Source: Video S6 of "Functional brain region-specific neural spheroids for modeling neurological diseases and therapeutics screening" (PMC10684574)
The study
The authors mix human iPSC-derived neurons (dopaminergic, glutamatergic, GABAergic) and astrocytes in set ratios, let them aggregate into spheroids in round-bottom wells, and record calcium activity in spheroids of different composition, in disease models and after drug treatment.

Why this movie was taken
It is part of the description of "single-neuron spheroids", which contain one neuron type plus astrocytes (90% neurons, 10% astrocytes). Two spheroids of healthy (wild-type) GABAergic neurons and astrocytes are shown, apparently one in each half of the frame. After about 3 weeks in culture they were incubated for 2 h in the calcium dye Cal6 (shown in grey, brighter when intracellular calcium rises). No drug treatment is mentioned for this movie. Live spinning-disk confocal, 20x water objective, listed focal plane 55 µm above the well bottom, 1.6 frames per second, 480 frames (5 min); playback 21 frames per second. No scale bar or printed clock; the paper gives spheroid diameters under 400 µm.

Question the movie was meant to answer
What calcium activity, if any, do cells in these spheroids show, where, and how do the signals of different cells relate in time?

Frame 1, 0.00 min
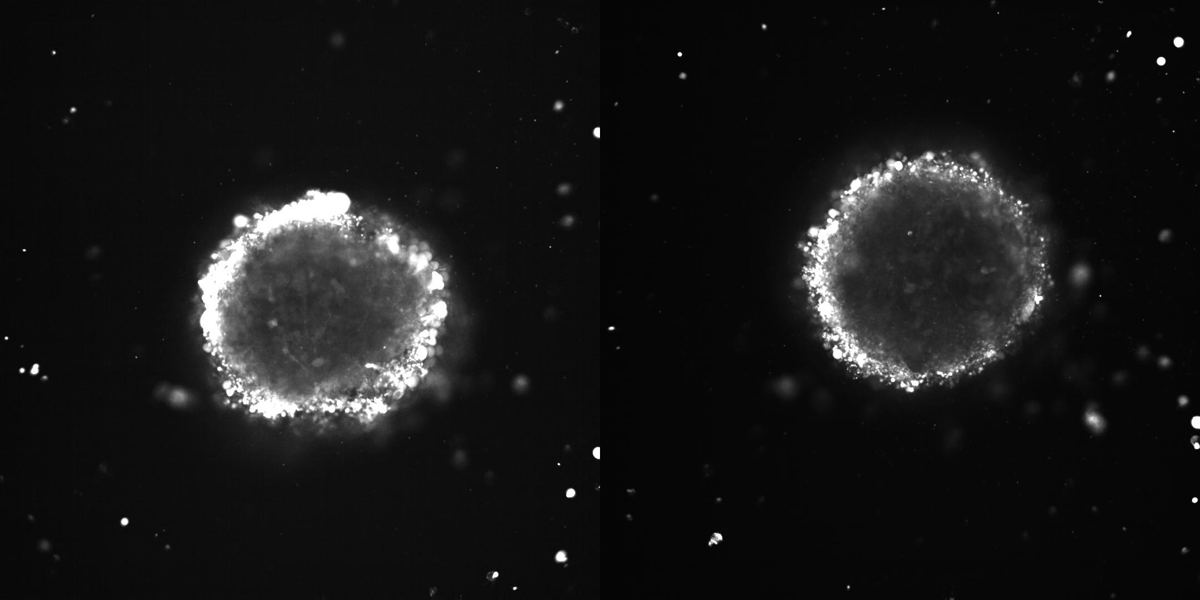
Each spheroid is a ball of human iPSC-derived GABAergic neurons with about one astrocyte for every nine neurons, wired together without added glutamatergic cells. When a neuron fires, voltage-gated channels admit calcium and Cal6 brightens. Astrocytes raise calcium more slowly, largely by release from internal stores in other preparations. GABA opens chloride channels: it silences mature neurons, but can depolarize young ones that still hold high chloride, so this network could be quiet, sparsely active or even coordinated. The recording asks which. At 1.6 frames per second it can follow transients lasting a second or more, but not individual spikes.

At this first moment both spheroids are compact and rounded, with a strongly Cal6-loaded shell around a dimmer core. The shell contains rounded bodies and fine granules, densest in a saturated patch on one spheroid. Some are probably stressed or dying cells and fragments with high resting calcium, although surface cells also load dye more easily and deep light is scattered. In the core of the spheroid in the close-up, a few faint cell bodies and thin processes stand out, probably neurons, though Cal6 does not identify cell type. One frame shows dye load plus resting calcium; activity will need brightness changes over time.

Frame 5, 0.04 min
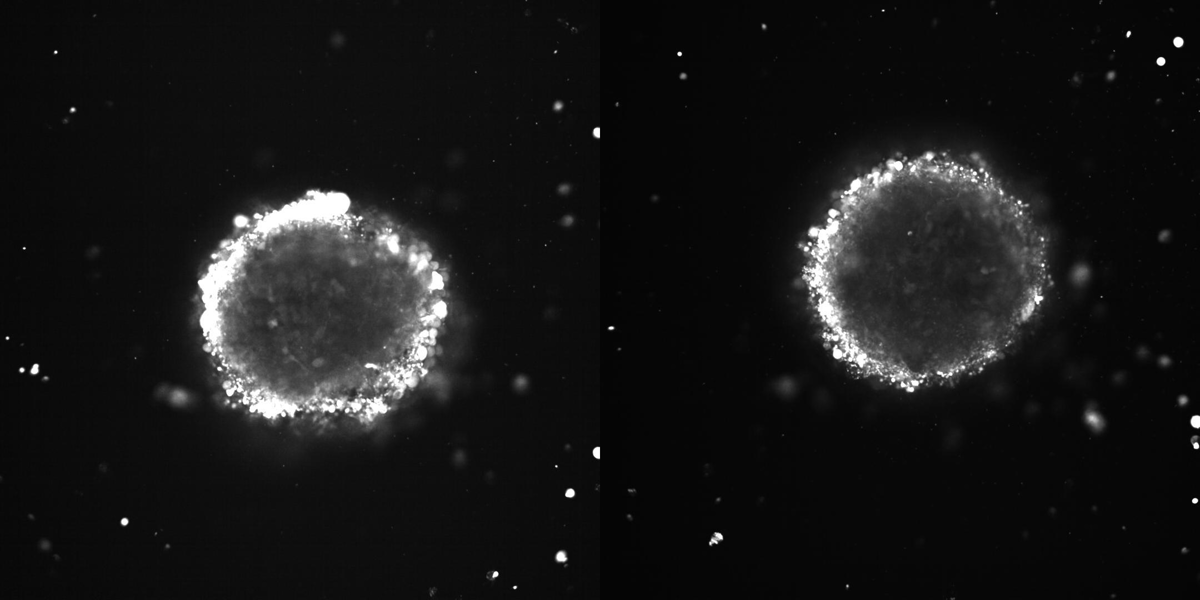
Cells in both spheroids are already changing their calcium in these first 2.5 seconds. In the second spheroid, two neighbouring structures at the inner edge of the shell brighten by about a quarter between 0.02 and 0.04 min, and an elongated shell cell on the opposite flank rises alongside. In the spheroid with the saturated patch, a slender body where core meets shell starts a rise at 0.04 min. Jumps within a frame or two fit spiking neurons admitting calcium through voltage-gated channels, though Cal6 does not identify the cells.

The whole core of the spheroid with the saturated patch meanwhile loses about 4% of its Cal6 signal, more toward one flank. Its steadily bright cell and the empty medium do not fall with it, so flicker or bleaching explains this poorly; many cells are probably clearing calcium after a shared rise that preceded the recording. Most shell bodies hold their brightness, which fits a standing dye load, but saturation hides changes in the brightest, and the shell is not uniformly inert.

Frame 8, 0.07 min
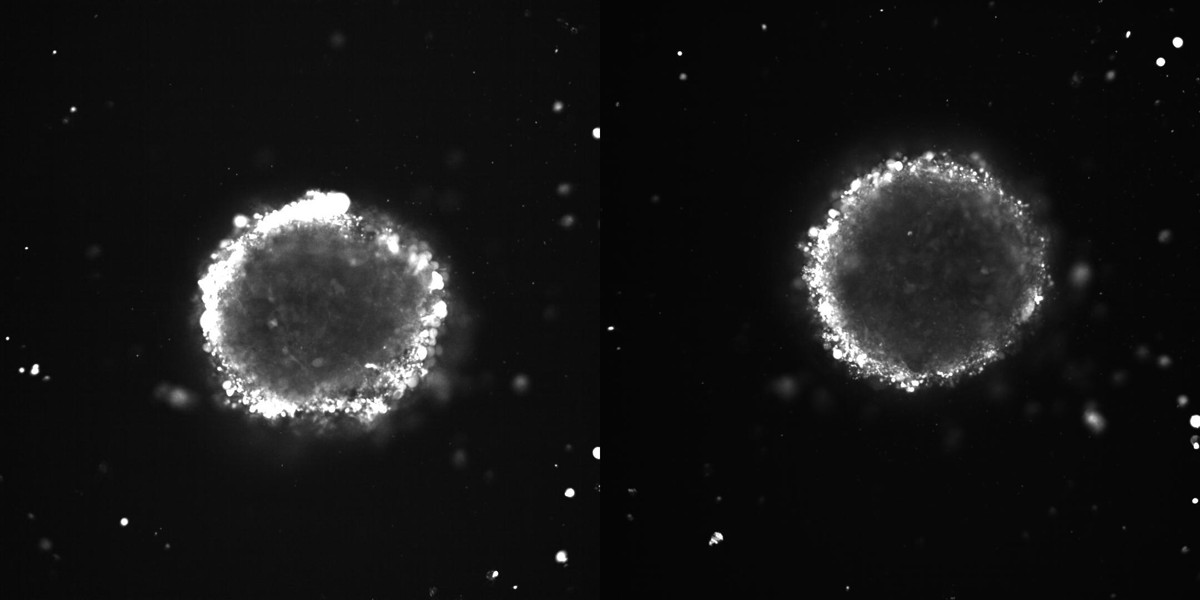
A slender cell at the core–shell border of the spheroid with the saturated patch peaks at 0.05 min and loses most of that rise by 0.07 min. A rise over one or two frames and a decline within about two seconds make a brief spike-driven transient likely, with pumps and exchangers then restoring resting calcium. The cells that rose first in the second spheroid are also fading, while other core bodies there brighten a little, so its cells do not all act together.

The core of the spheroid with the saturated patch keeps dimming diffusely and flattens out near 0.07 min, about 6% below its starting level. The steadily bright cell beside its thin process does not dim. A decline that levels off within seconds, while a bright neighbour holds, favours recovery from a shared calcium rise over bleaching or a focus shift. The rise itself was not recorded, so this remains an inference.

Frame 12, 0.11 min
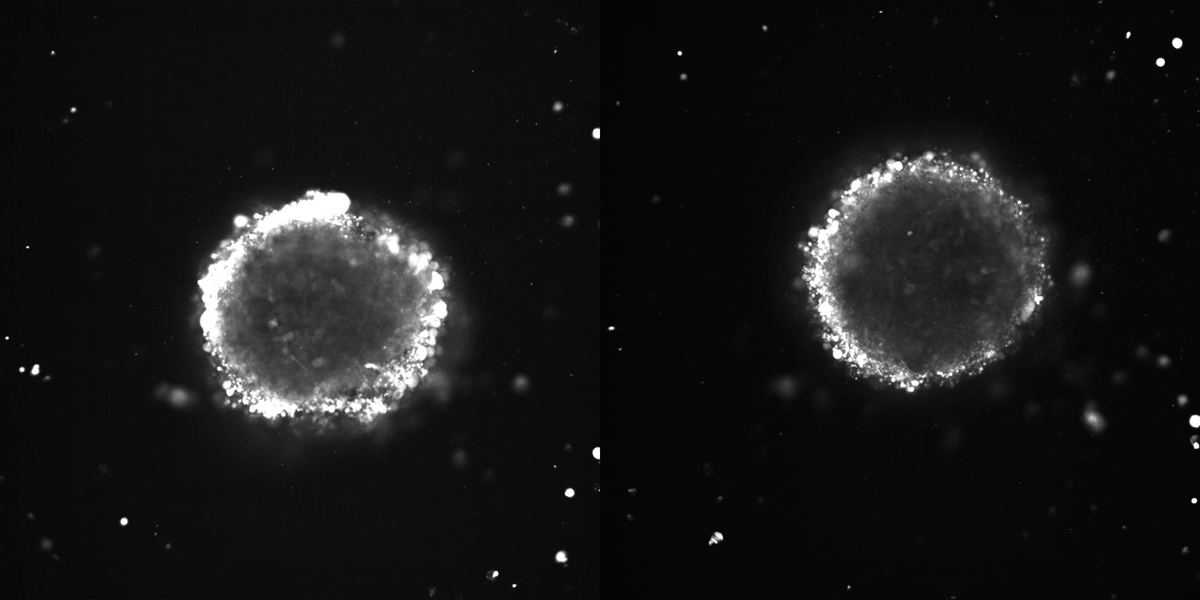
The whole core of the spheroid with the saturated patch raises its calcium together. Its Cal6 signal climbs about 8% between 0.08 and 0.11 min, and about 13% toward one flank, while empty medium and the steadily bright core cell hardly change. The rise reaches most of the core within about one frame (0.6 s), which suggests a population event rather than a slow wave passing from cell to cell; out-of-focus light from cells above and below probably gives it its diffuse look.

One small cell beside the steadily bright cell joins in sharply. It is about 60% brighter at 0.11 min than one frame before, and a short process next to it lights up too. That fits a neuron firing, with calcium entering soma and neurite together. Other core bodies also rise in this interval, some a frame or two earlier, so this cell is probably a participant rather than the source. In the second spheroid, a larger core body brightens by about a fifth over the same seconds, more slowly.

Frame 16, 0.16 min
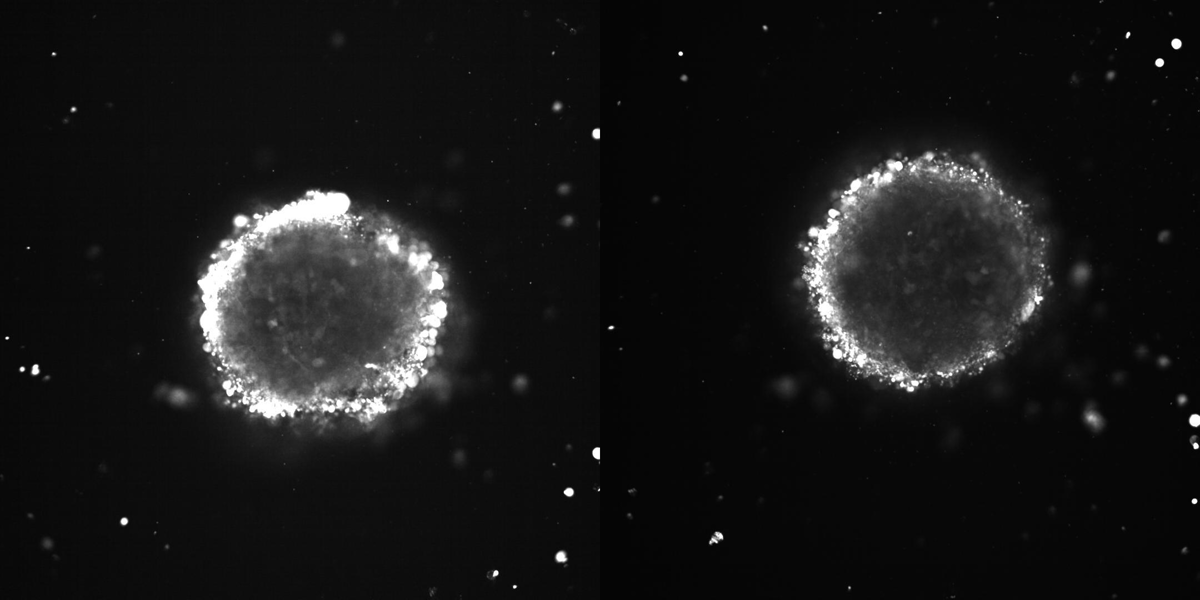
The small core cell clears the calcium it gained at 0.11 min, losing most of that Cal6 signal by 0.16 min. An abrupt rise with a smooth decay over about two seconds is the shape of a neuronal calcium transient, in which a spike or short burst is followed by extrusion and release from the dye. An astrocyte is less likely, though not excluded.

Its surroundings behave differently. The shared core signal stays high through this interval, and another core body keeps the raised calcium it gained during the rise, so the population event outlasts this cell's part in it. The slender cell at the core–shell border fires again, from about 0.13 to 0.14 min, some five seconds after its last peak and out of step with the small cell. In the second spheroid the elongated shell cell brightens again at 0.15 min, so at least one bright shell body is a living, active cell. Several rhythms therefore run side by side, some shared and some private.

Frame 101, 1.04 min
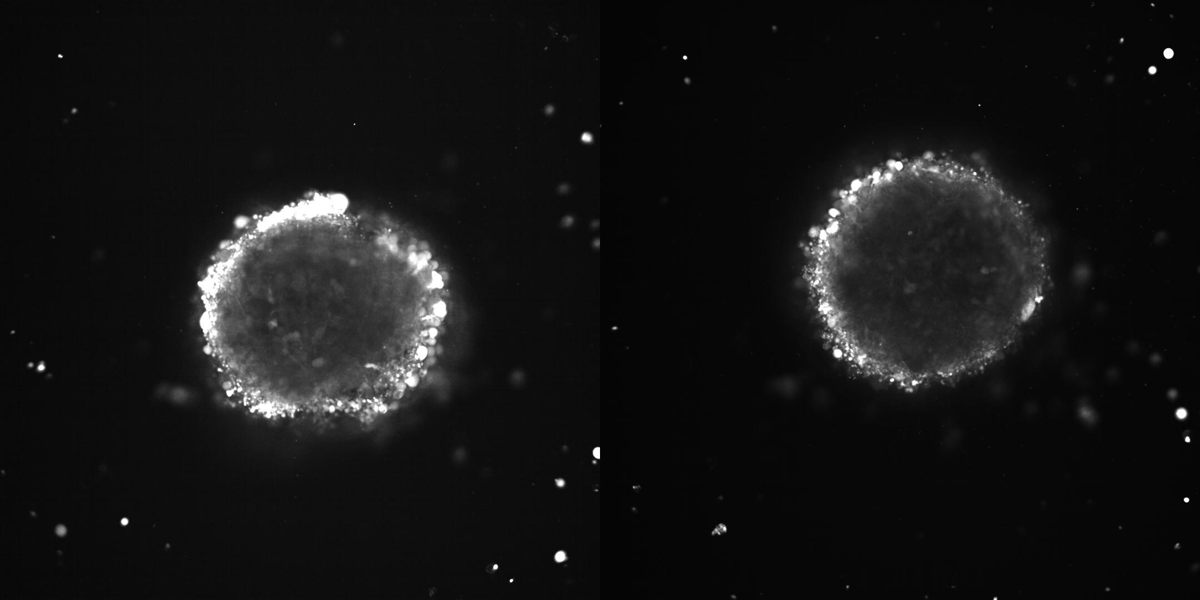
The core of the spheroid with the saturated patch pulses as a population, with shared calcium rises peaking near 0.38, 0.52, 0.67, 0.86 and 1.01 min. The first gap is about 14 s and later ones mostly near 9 s. The small cell beside the steadily bright one fires four times (0.52, 0.67, 0.85, 1.00 min), each within about three frames after a shared rise begins, but it misses the one at 0.38 min. It is probably recruited by, or driven in common with, many neighbours. How GABAergic neurons recruit each other is not shown; depolarizing GABA, gap junctions or stray excitatory cells are candidates.

Other cells keep their own time. The slender cell at the core–shell border fires about every five seconds, then falls silent from 0.64 min onward. In the second spheroid, whose shared core ripple is weaker, two neighbouring structures give a train of rises from about 0.24 to 0.70 min and then pause.

Both spheroids also dim steadily, most in their shells, consistent with bleaching or dye loss beneath the pulses.

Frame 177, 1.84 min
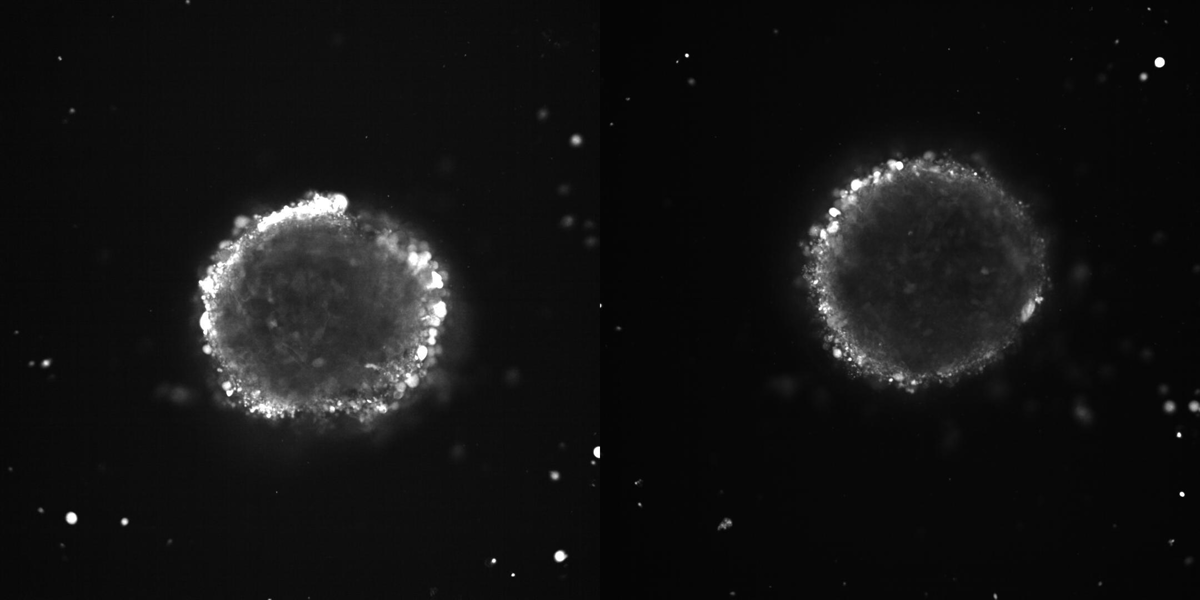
The core of the spheroid with the saturated patch keeps its population rhythm, with five shared calcium rises beginning near 1.15, 1.32, 1.50, 1.66 and 1.80 min. The small cell beside the steadily bright one fires at 1.18, 1.34, 1.48, 1.64 and 1.71 min. The first two follow the shared rise, the next two slightly precede it, and the last falls between rises, so its coupling is loosening and it can probably fire on its own. The short process beside it brightens with the soma at 1.71 min, as expected if the process is its neurite.

The slender cell at the core–shell border resumes firing at 1.19 min after some 30 s of silence, independently of the small cell. A rounded body on the inner shell gives slower rises, at 1.28 and 1.74 min, which could be astrocytic or slow neuronal calcium release. In the second spheroid, many bodies fire separately, and the elongated shell cell pulses every few seconds.

The persistently bright cell does not join and keeps fading, consistent with bleaching or dye loss.

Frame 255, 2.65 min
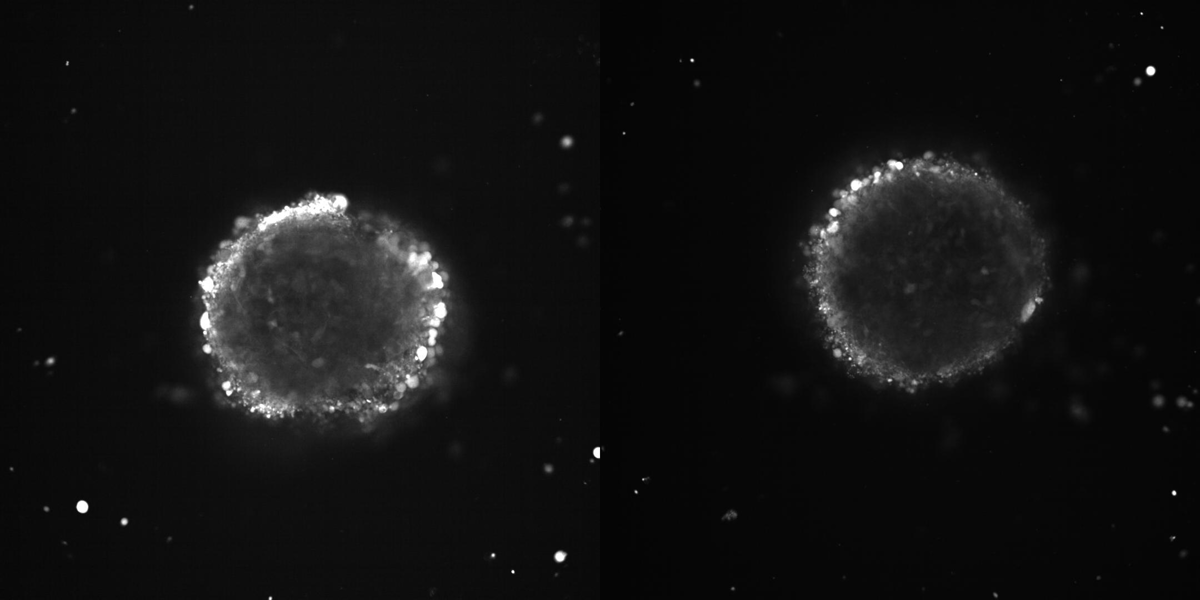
Calcium activity continues in both spheroids through this interval. In the spheroid with the saturated patch, five shared core rises begin near 1.98, 2.11, 2.26, 2.47 and 2.62 min. The small cell beside the steadily bright one fires six times, at 1.84, 1.96, 2.12, 2.26, 2.34 and 2.47 min. Most of these lie near the start of a shared rise, but the one at 2.34 min comes alone. The population rhythm therefore biases when this cell fires without dictating it.

In the second spheroid, the pair of neighbouring structures that fired in trains is mostly quiet until about 2.12 min and then bursts again until about 2.4 min. They rise together, which fits soma and neurite of one cell, or two tightly coupled cells. Clusters of events between long silences resemble neuronal bursting.

Inhibition is evidently not silencing these GABAergic networks altogether, although the movie cannot say whether GABA excites, restrains or merely times the firing. Both spheroids dim further while staying compact, consistent with bleaching or dye loss.

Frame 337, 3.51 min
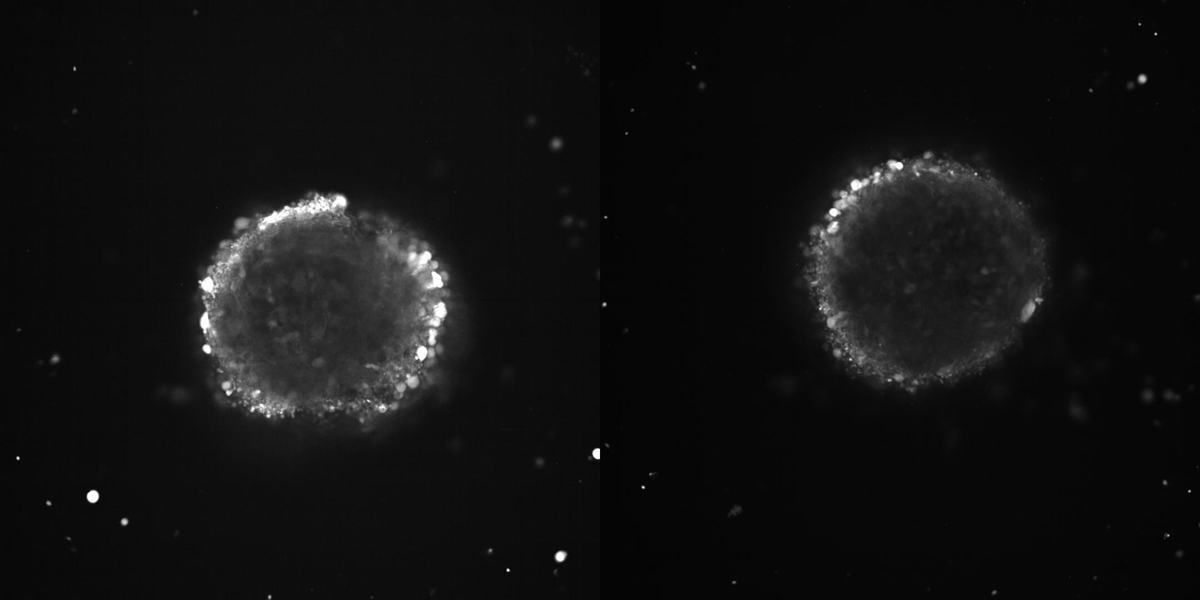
The small core cell remains active beside its steadily bright neighbour, firing at 2.68, 2.79, 2.84, 2.96, 3.11 and 3.23 min and just starting again at 3.51 min. Rises at 2.96 and 3.11 min are small; after 3.23 min it is quiet for about 16 s. Six shared core rises begin near 2.76, 2.92, 3.08, 3.22, 3.35 and 3.48 min in the same spheroid. Their spacing has shortened to about 8–9 s, so the population has not run down even though its dye is fading.

A narrow body in the same core shows a much slower rise, building from about 2.6 min to a broad peak near 2.85 min and declining over some 30 s. That time course suits an astrocyte, or a neuron releasing calcium from stores; slow oscillations occur in striatal GABAergic neurons too (PMC6927941). One inner-shell body that had pulsed repeatedly stays high near 2.9 min and then fades without further clear pulses, perhaps as its calcium handling changes.

The second spheroid stays active, its paired structures bursting between about 2.67 and 3.04 min.

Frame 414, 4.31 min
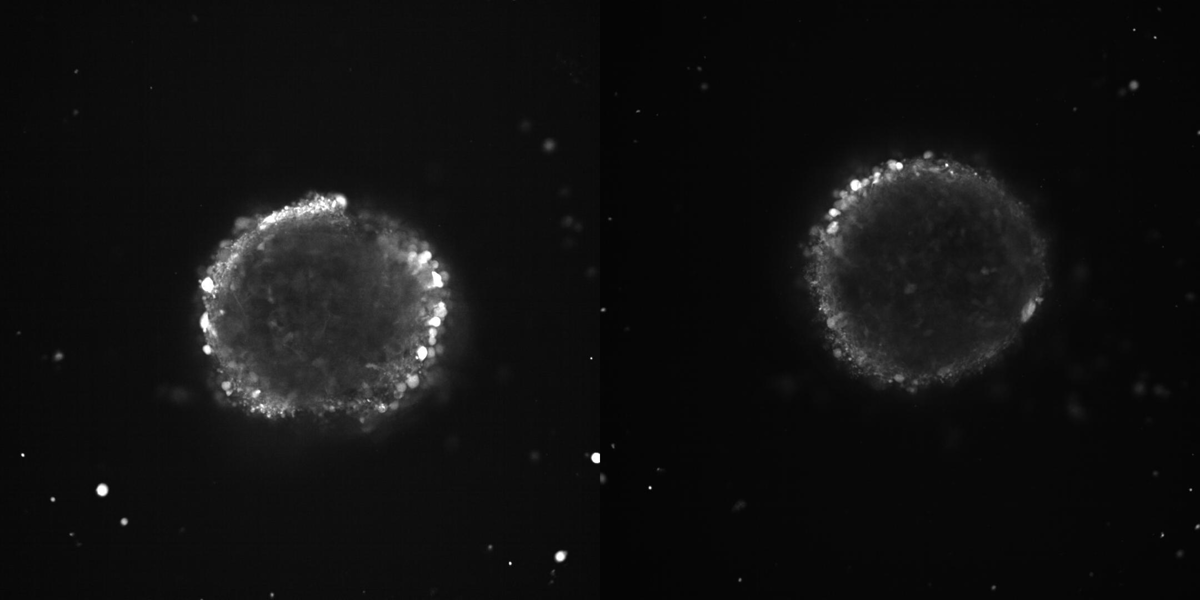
The small cell beside the persistently bright core cell fires seven more times, at 3.58, 3.64, 3.78, 3.86, 4.07, 4.18 and 4.27 min, each with a rise over one or two frames and a decay over a few seconds. Six shared core rises start near 3.60, 3.74, 3.86, 3.98, 4.12 and 4.27 min in the same spheroid. Some of the cell's events coincide with them and others do not, so private excitability and network drive both seem to act on it.

The slender cell at the core–shell border fires eight times, without a fixed relation to the small cell. The narrow core body shows a second slow calcium rise near 3.8 min, about 55 s after its first. The persistently bright neighbour takes no visible part.

In the second spheroid, the paired structures fire repeatedly from about 3.53 to 4.16 min, and the elongated shell cell keeps pulsing every few seconds. Both spheroids have dimmed slightly further while staying compact, consistent with bleaching or dye loss.

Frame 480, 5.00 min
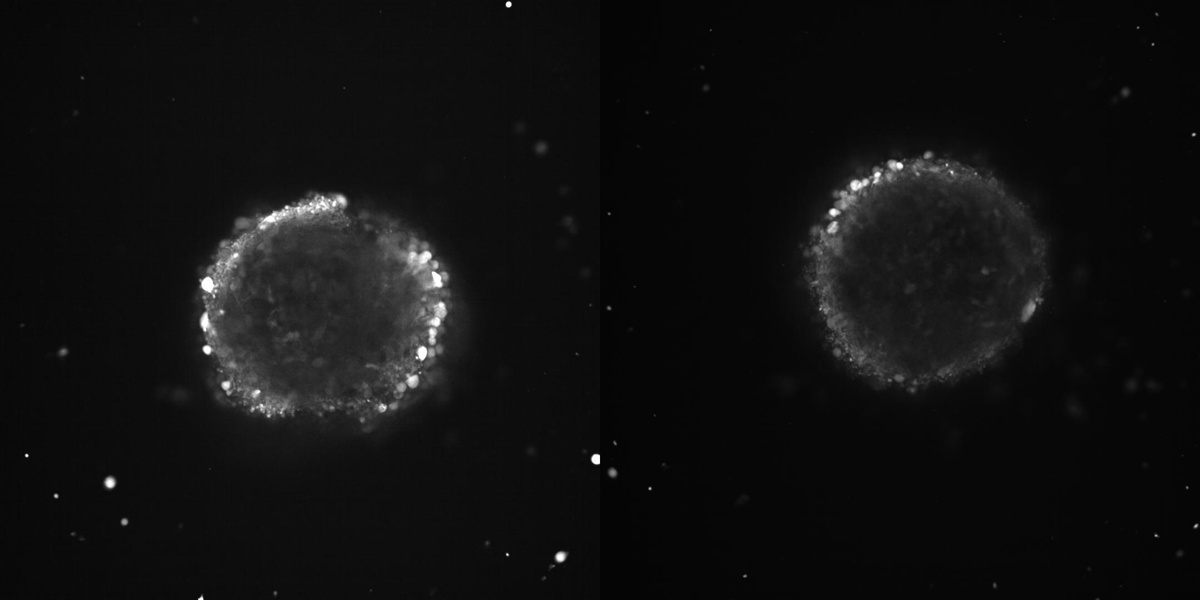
Both spheroids are still active as the recording ends. The small core cell fires at 4.39, 4.44, 4.57, 4.65, 4.72, 4.83 and 4.97 min, and is still raised at 5.00 min. The short process beside it brightens with the soma, as expected for its neurite. Five shared core rises begin near 4.41, 4.54, 4.67, 4.80 and 4.92 min around it, about 8 s apart, and a third slow rise of the narrow core body peaks near 4.6 min.

The slender cell at the core–shell border fires eight times in this last stretch. In the second spheroid, the paired structures burst from about 4.5 to 4.76 min and the elongated shell cell continues its rapid pulses, so bright shell bodies include living, excitable cells as well as bodies that never change.

These GABAergic spheroids thus combine a shared rhythm with many private ones, without added glutamatergic cells. Without blockers of GABA receptors, glutamate receptors or gap junctions, the movie cannot identify what couples the cells or what part GABA plays.

